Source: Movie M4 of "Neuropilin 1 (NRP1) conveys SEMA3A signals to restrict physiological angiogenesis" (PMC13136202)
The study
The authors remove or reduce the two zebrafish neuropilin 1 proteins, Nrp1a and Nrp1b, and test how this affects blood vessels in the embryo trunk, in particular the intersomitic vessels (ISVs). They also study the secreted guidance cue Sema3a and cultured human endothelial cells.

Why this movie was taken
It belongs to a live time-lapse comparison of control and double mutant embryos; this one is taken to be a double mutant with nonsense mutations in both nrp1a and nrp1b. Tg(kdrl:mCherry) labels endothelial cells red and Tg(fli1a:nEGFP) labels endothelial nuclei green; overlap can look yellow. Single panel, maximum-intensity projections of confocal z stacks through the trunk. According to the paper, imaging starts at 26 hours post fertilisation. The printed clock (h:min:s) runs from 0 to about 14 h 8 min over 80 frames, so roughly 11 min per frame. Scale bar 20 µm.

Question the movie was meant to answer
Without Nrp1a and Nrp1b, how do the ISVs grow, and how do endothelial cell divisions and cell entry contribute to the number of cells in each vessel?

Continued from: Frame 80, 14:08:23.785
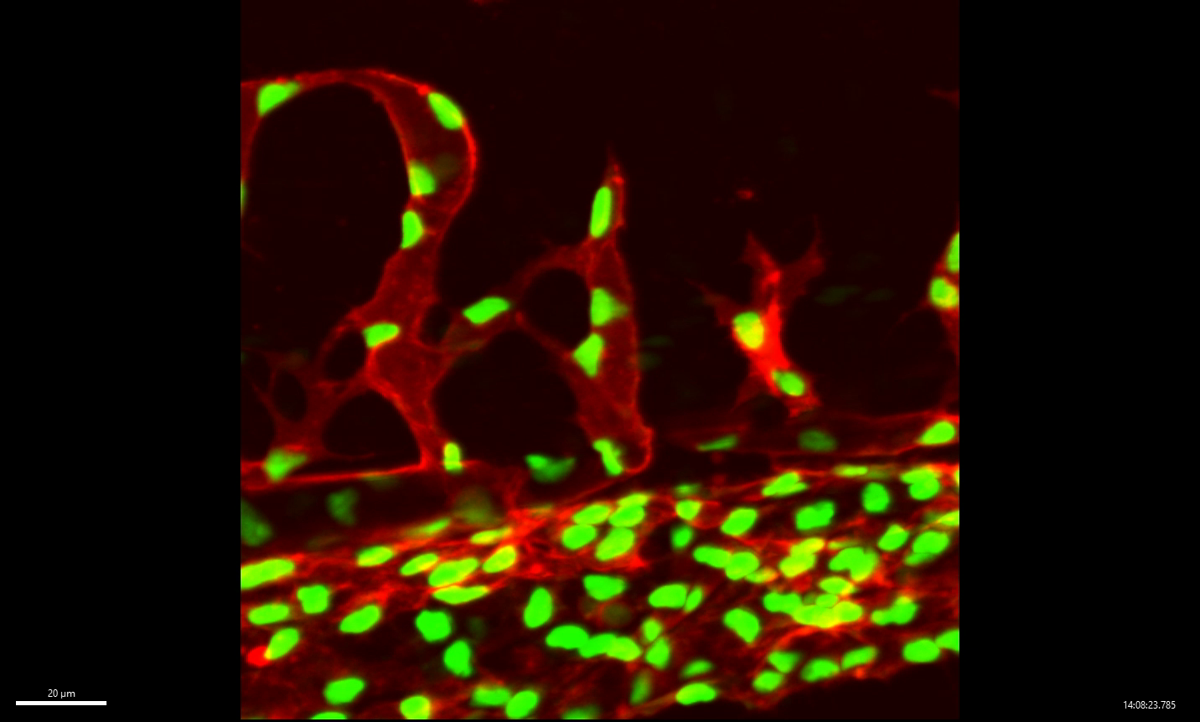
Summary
ISVs grow when a leading endothelial cell advances dorsally while division and migration supply cells behind it. Here, neighbouring sprouts began uneven (0:00): one laggard had a single cell, while the others stood taller. Division added cells in all four main sprouts by about 5:00; the laggard's only cell divided between about 3:34 and 4:40. From then on, the sprouts mostly rearranged their cells.

The sprout that met a dorsal process by 3:34 stabilised and opened from about 8:00, its upper part widening from about 10 µm at 7:40 to 17 µm by 10:33, as expected of an expanding lumen. A dorsal cell divided at 7:30–7:52, and one daughter entered this ISV by 8:46; another nucleus rounded the bend by 14:08. A lateral bridge to its neighbour, formed from about 1:58, persisted and took up a cell. In that neighbour, a cell climbed from the root at about 5:00; it later probably began to open, but lost its front branches. The laggard stayed short with two cells, and its basal contact thinned.

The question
The movie answers partly. In this presumed double mutant, ISVs grew unevenly: one connected dorsally, while its neighbour and the laggard did not within the field. In the companion movie, presumably the control, three ISVs had all joined a continuous dorsal vessel by about 5:10 and formed no lasting lateral bridges. Cell gain came mainly from division before about 5:00 (0:21–1:04, 1:58–2:19, 2:51–3:13 and 3:34–4:40). The laggard gained a cell without recovering (compare 3:34, 7:08 and 14:08), so division alone did not ensure advance. Entry occurred dorsally by 8:46. A basal cell moved up one stalk, but none was clearly seen crossing from the aorta; the crowded projection and roughly 11-minute sampling could hide it. With one embryo of each kind and inferred genotypes, neither altered division or entry rates nor their dependence on Nrp1 can be established.

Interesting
First, the arched vessel forms persistent lateral links on both sides (from about 1:58 and 3:45), one containing a nucleus (10:33, 14:08). A wide-field companion movie, presumably of a mutant, also shows linked, stunted ISVs; its presumed control does not. Reduced repulsion, for example by Sema3a, could permit these. Persistence is clear, but the cause is a guess, as is whether the links carry blood. Counting links in controls, mutants and mosaic embryos, with angiography, would test this.

Second, the arched vessel widens dorsally while its root stays narrow (10:33, 14:08), and cells enter from above. Its lumen may be fed dorsally, although the dorsal vessel itself thins to about 5 µm by 14:08. Flow could bias the migration: in other zebrafish ISVs, venous flow promotes upstream endothelial movement (PMC6294260). The widening and entry are clear; the role of flow is uncertain. Tracking blood cells and stopping the heartbeat would help.

Third, the laggard keeps its forked front and two cells yet hardly climbs after 5:00. Its nuclei close from about 21 to 14 µm apart between 8:46 and 14:08, and its base looks nearly separate by the end. It may regress or detach. The stall is clear; detachment is only moderately likely. Full z stacks, longer imaging and a junction or membrane marker would show whether it remains connected.

